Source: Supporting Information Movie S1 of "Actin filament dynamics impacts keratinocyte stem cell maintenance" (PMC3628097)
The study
The authors culture human epidermal keratinocytes from newborn foreskin at clonal density on lethally irradiated mouse 3T3-J2 feeder cells. They compare colonies founded by cells with high growth potential ("growing") with colonies that soon stop growing ("terminal"), testing epidermal growth factor (EGF) signalling and actin organisation.

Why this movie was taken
To watch one living colony after EGF is added. Colonies were grown for 6 days without EGF, then given 30 ng/ml EGF. Single-panel time-lapse, apparently phase contrast, with no fluorescent marker and no drug mentioned; 37°C, 10% CO2. Images were taken every 5 min for 180 min after EGF addition. No clock or scale bar is visible in the two frames seen; the file contains repeated frames.

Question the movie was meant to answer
How, if at all, do the colony's outline and area, and the shape and position of its cells at the edge and centre, change after EGF?

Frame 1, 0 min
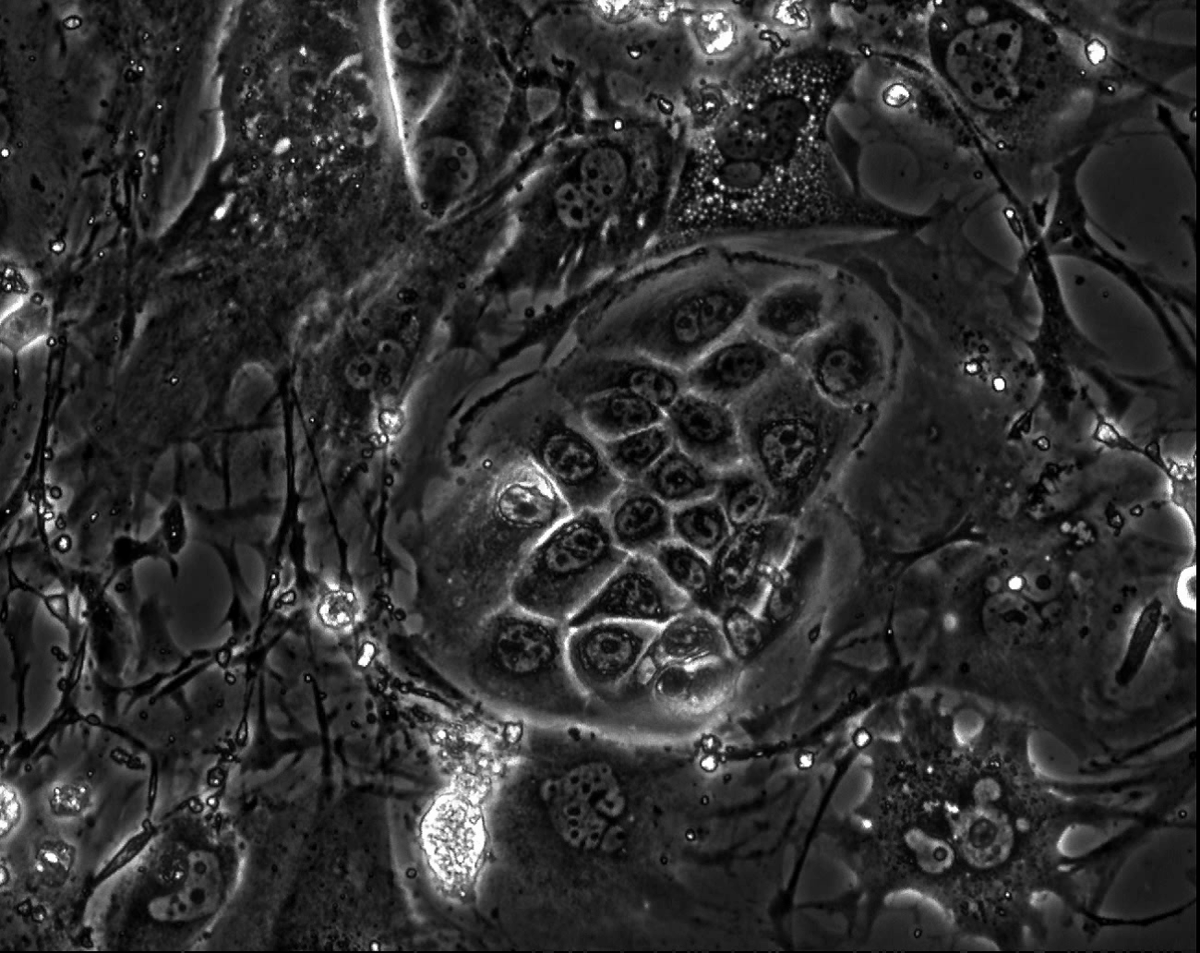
This is a young clone of human epidermal keratinocytes, about two dozen cells probably descended from one founder, growing among lethally irradiated 3T3 feeders. The feeders cannot divide but supply matrix and growth factors; here they are huge, flat cells with large or irregular nuclei, some vacuolated and some apparently dying, and they border the colony on all sides. In keratinocytes generally, cadherin junctions backed by actin hold neighbours together, while integrins and actin-driven lamellae at the rim grip and advance over the substrate. EGF receptor signalling can shift that balance, through Rac, PI3K and ERK, toward protrusion and movement, or, through myosin light chain kinase, toward contraction; the experiment asks which happens here.

At the start, after six days without EGF, the colony is cohesive. Small, tightly packed polygonal cells fill the centre, joined along continuous phase-bright borders, while the rim cells are larger and spread broad, thin, organelle-poor lamellae outward, giving a rounded outline with a notch at the upper left. Nuclei with prominent nucleoli suggest active biosynthesis. Two refractile cells near the lower margin and one at the left flank stand thicker than their neighbours; they could be dividing, loosening or beginning to stratify, and one frame cannot decide. Two dozen cells after six days means only four or five doublings, whereas the study's other filmed colony already holds well over a hundred small cells. This clone therefore looks slow, and may be the terminal colony rather than the growing one; the file does not say which, and no EGF response can be judged yet.

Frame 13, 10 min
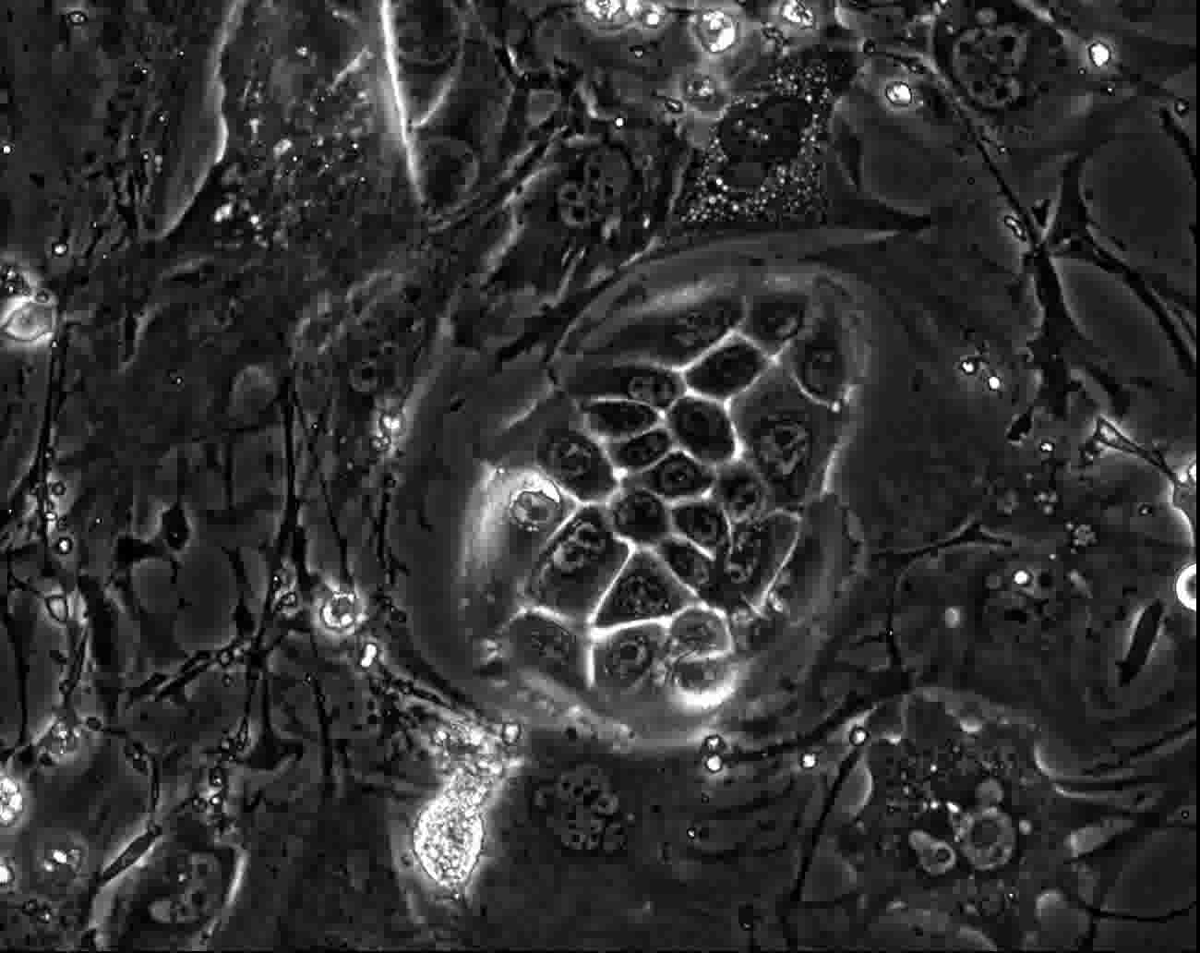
The colony has responded within ten minutes by drawing inward and thickening, rather than by spreading. By 5 min the rim cells have formed a band parallel to their free edge, and by 10 min that band has swept inward along the left and lower left flanks, piling into a thick ridge outside the refractile left-flank cell. The upper right margin pulls in by most of a cell's width. Outer nuclei have moved toward the centre, so the area they span has fallen by about 7%, and the borders between central cells have become much brighter in phase contrast, as expected if cells bulge upward against one another. The feeders keep their shape and brightness, so a general disturbance or focus change is unlikely. The cells also begin to turn together, by two to three degrees counterclockwise.

In other epithelial cells, EGF drives Rac- and PI3K-dependent ruffling within minutes. In this study, shrinking of terminal colonies is attributed to myosin pulling on a circumferential actin network through EGFR, ERK and MLCK, and later work from the group recalls that ROCK or myosin inhibitors abolish EGF-induced colony dynamics (PMC6904747). A rim band moving inward while the whole cell group compacts fits such circumferential contraction, perhaps with ruffling on top, but actin and myosin are not visible here. Cell contacts hold, so the colony pulls in as one sheet instead of scattering. A thin lamella may remain outside the ridges on the left, so the loss of attached area is uncertain there.

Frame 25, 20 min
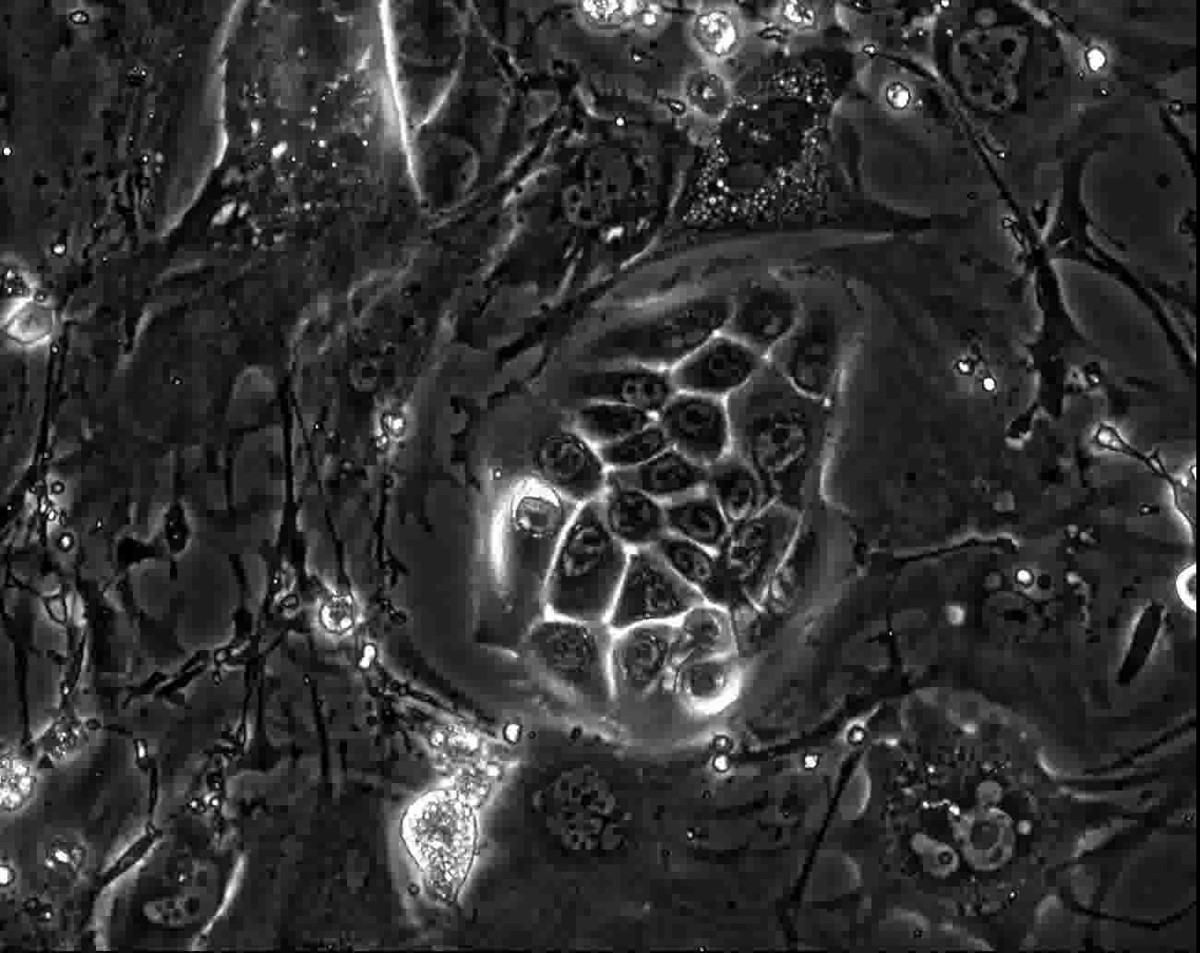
The colony has stopped simply pulling in and is now reorganising its rim and turning slightly as a sheet. Relative to the feeders, which barely move, the cells at opposite ends have shifted sideways in opposite directions, the left flank has slid down and the right flank slightly up: a counterclockwise turn of a few degrees. Neighbours largely keep their places, so intact junctions are probably transmitting the traction of the rim cells through the group. Keratinocyte colonies are known to rotate in other work; whether EGF started this turn cannot be told without earlier footage.

The left-flank ridge sharpens into a narrow wall by 15 min, then shortens and curves closer to its refractile cell by 20 min, while bands along the upper and lower rim fade. Such turnover fits transient actin ruffles. Nuclei in several central cells are clearer, perhaps because those cells have flattened a little. The lower refractile cell remains thick and undivided, and no cell leaves the colony.

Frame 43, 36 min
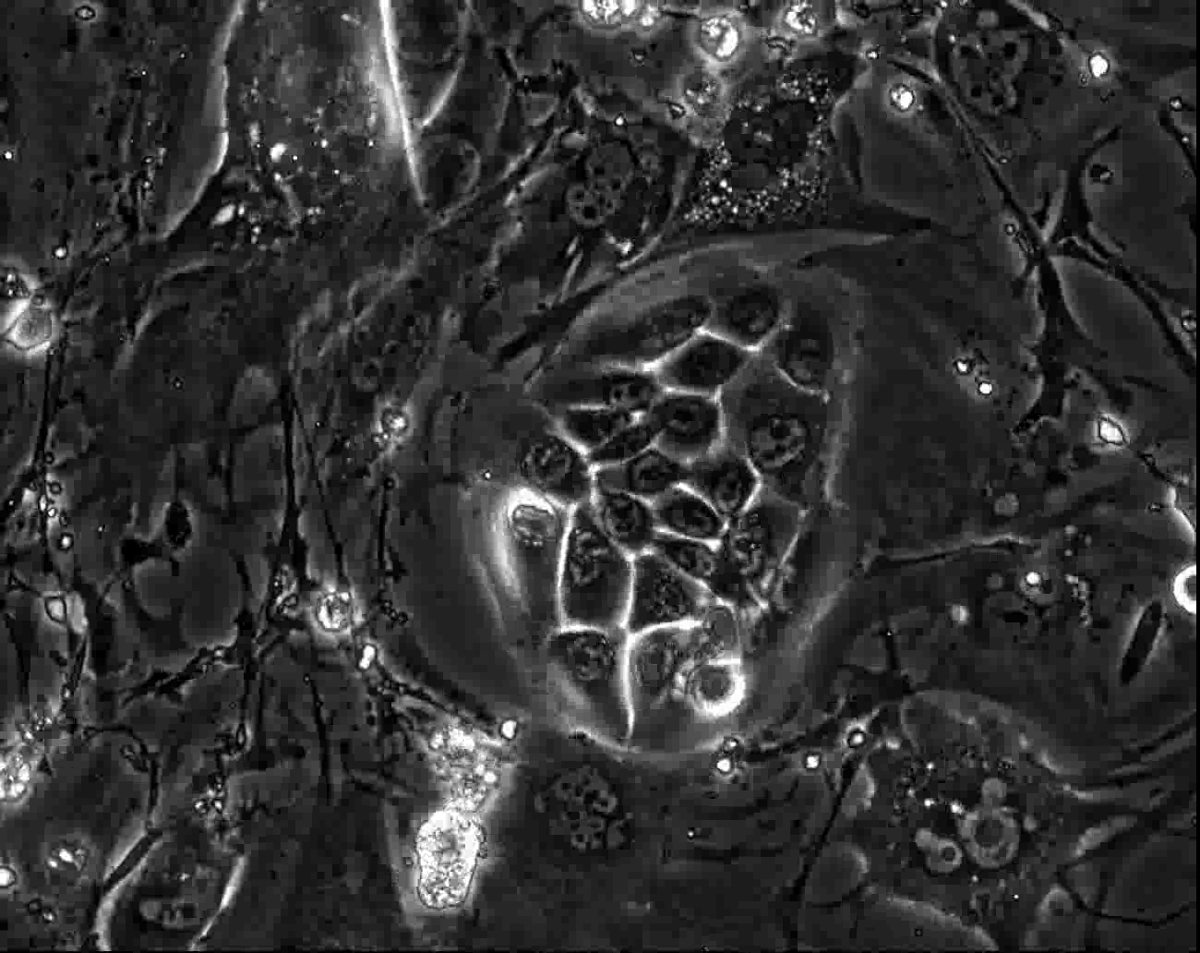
The colony keeps turning counterclockwise as a linked sheet, and its inward pull has stopped. Cells at the top have moved one way and cells at the bottom the other, adding roughly five degrees, while the feeders hardly move and most neighbours stay together. Nuclei at opposite ends are no closer than before, and those across the middle are slightly further apart, so contraction is no longer dominant. The persistence and single direction of the turn favour coordinated traction, probably through cadherin junctions, over passive recoil.

The rim is also remodelling locally. The two lowest cells have extended toward the colony edge, and from about 31 min their shared border reaches almost to it; the notch at the lower left has smoothed over. On the left flank the wall slants with the turning cells and fainter folds appear outside it, consistent with continuing actin-driven ruffling. The lower refractile cell has become rounder, as before mitosis or with loosening adhesion, but has not divided.

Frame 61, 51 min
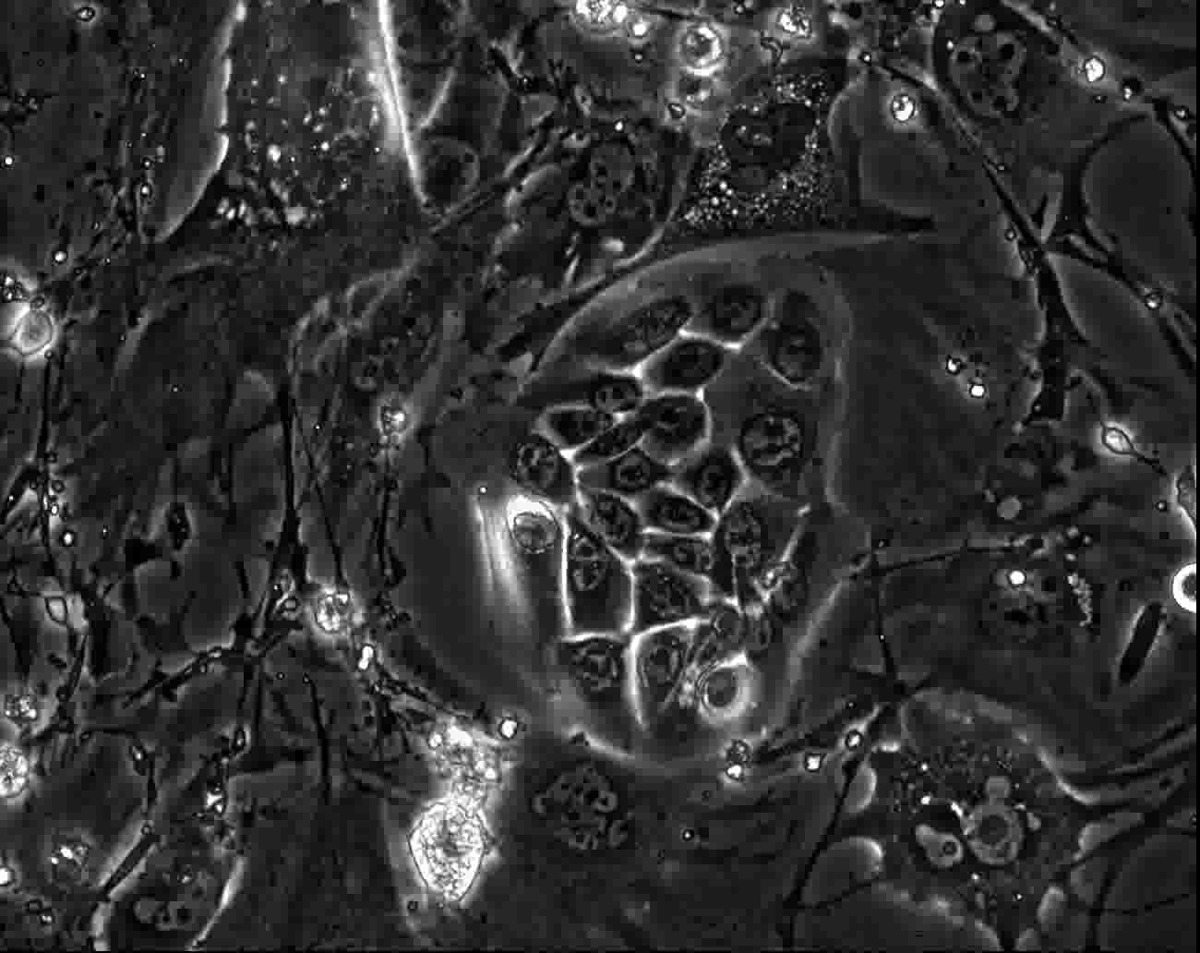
The colony keeps turning counterclockwise as one junction-linked sheet, adding only a few degrees, without loosening. Upper cells have moved toward the left flank and the lowest cells slightly the opposite way; opposite nuclei keep almost the same separation, so neither contraction nor spreading dominates the cell group. The larger movement at the top suggests uneven traction around the rim.

On the left flank, the thick wall splits gradually, showing several parallel folds by 51 min. Repeated actin-driven ruffling of the broad lamella could do this, as could buckling of slack membrane while the neighbouring cells turn. The lower refractile cell loses much of its bright halo between 46 and 51 min without dividing. It has probably become lower or partly respread, which weakens the earlier suggestion of mitotic rounding.

Clearer nuclei along the right side suggest local flattening, though focus may contribute. The feeder at lower right develops brighter concave edges, so feeders are not entirely static; 3T3 cells can also respond to EGF.

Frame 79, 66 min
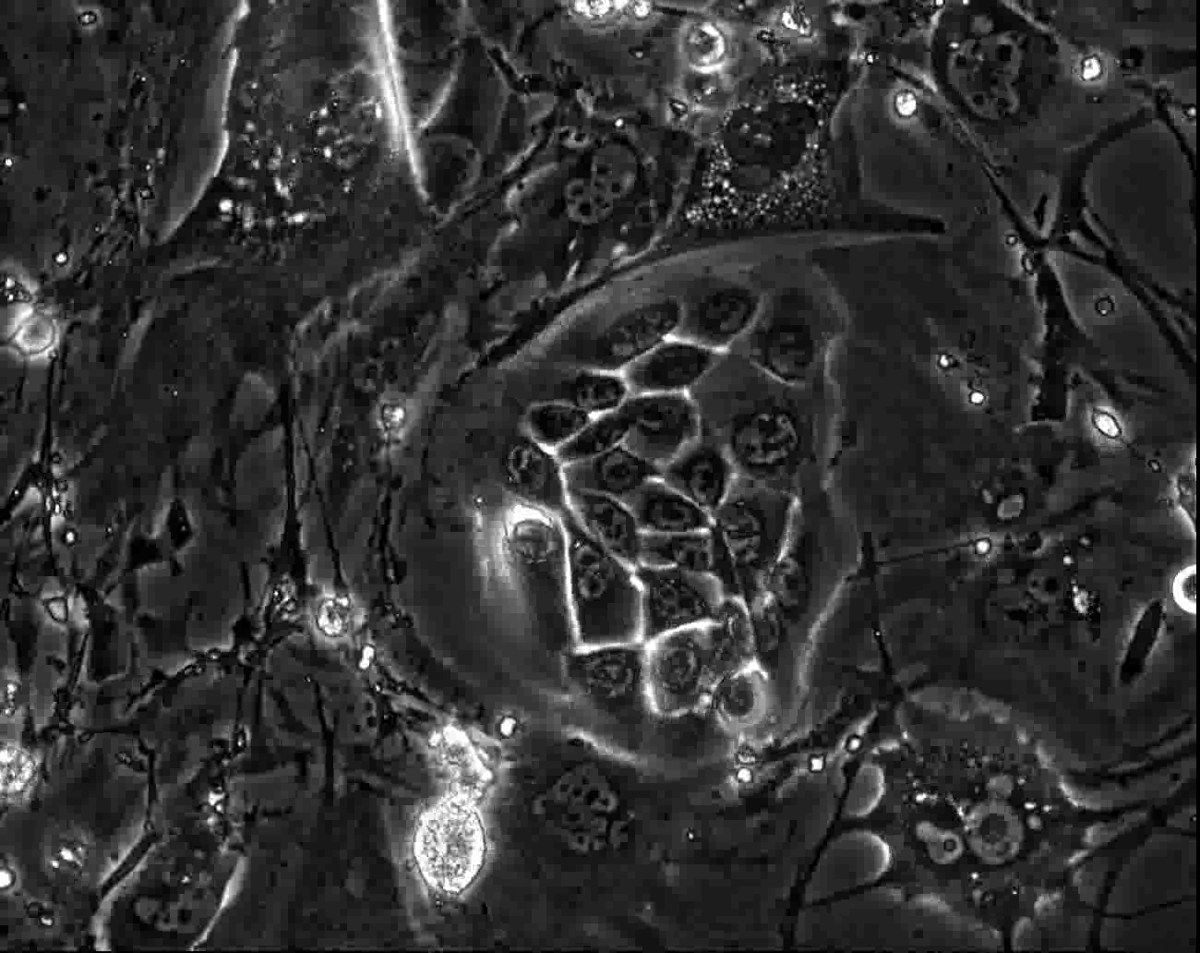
The colony keeps turning counterclockwise as a linked sheet, adding about four degrees: cells at the top shift toward the left flank, left-flank cells move down and the lowest cells move the opposite way to the top. Nuclei at the two ends keep nearly the same separation while those across the middle drift slightly apart, so the cell group widens by a few percent. The early contraction is being undone slowly as the sheet turns.

The rim now advances at the upper left, where a lamella smooths the former notch and pushes its edge out over or against the feeder. Because the upper cells drift that way, this lamella probably supplies some of the traction. The thick left-flank folds shorten and become diffuse by 66 min, as expected if ruffles relax or spread.

Between 59 and 66 min, the long border of one bottom cell hooks beneath it and closes. That cell has probably drawn in its outward extension or been enclosed by its neighbours. The lower refractile cell loses still more halo without dividing, supporting flattening.

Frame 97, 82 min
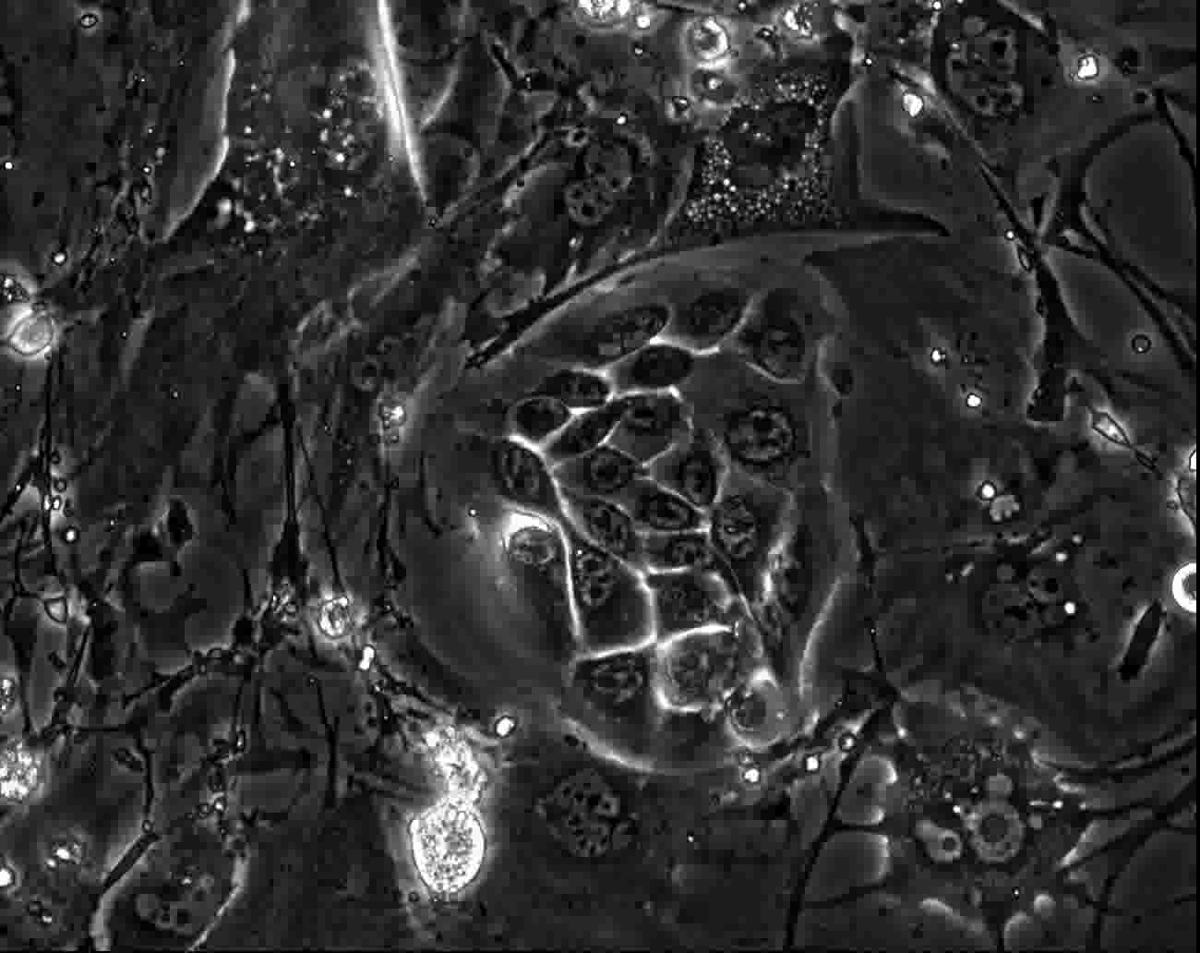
The colony keeps turning counterclockwise as a joined sheet, by three to four degrees, and spreads slightly without breaking apart, so that by 82 min the cell group has regained about the area it had before the early contraction. The upper cells drift toward the left flank while the bottom cells move the opposite way and a little outward; cells along the two sides shift less. Some nuclei therefore end up slightly further apart, especially between the top and the lower right, so the sheet is shearing and stretching a little as well as turning. Uneven traction from the rim lamellae, carried through intact junctions, would explain this.

The left-flank folds keep fading into a smooth, thin lamella, consistent with ruffles relaxing as membrane spreads. On the right flank, the border between neighbouring cells thickens and roughens from about 71 min, and nearby nuclei become harder to see, probably because membrane is ruffling or cells are overlapping there. The lower refractile cell shifts toward the margin, still attached and undivided.

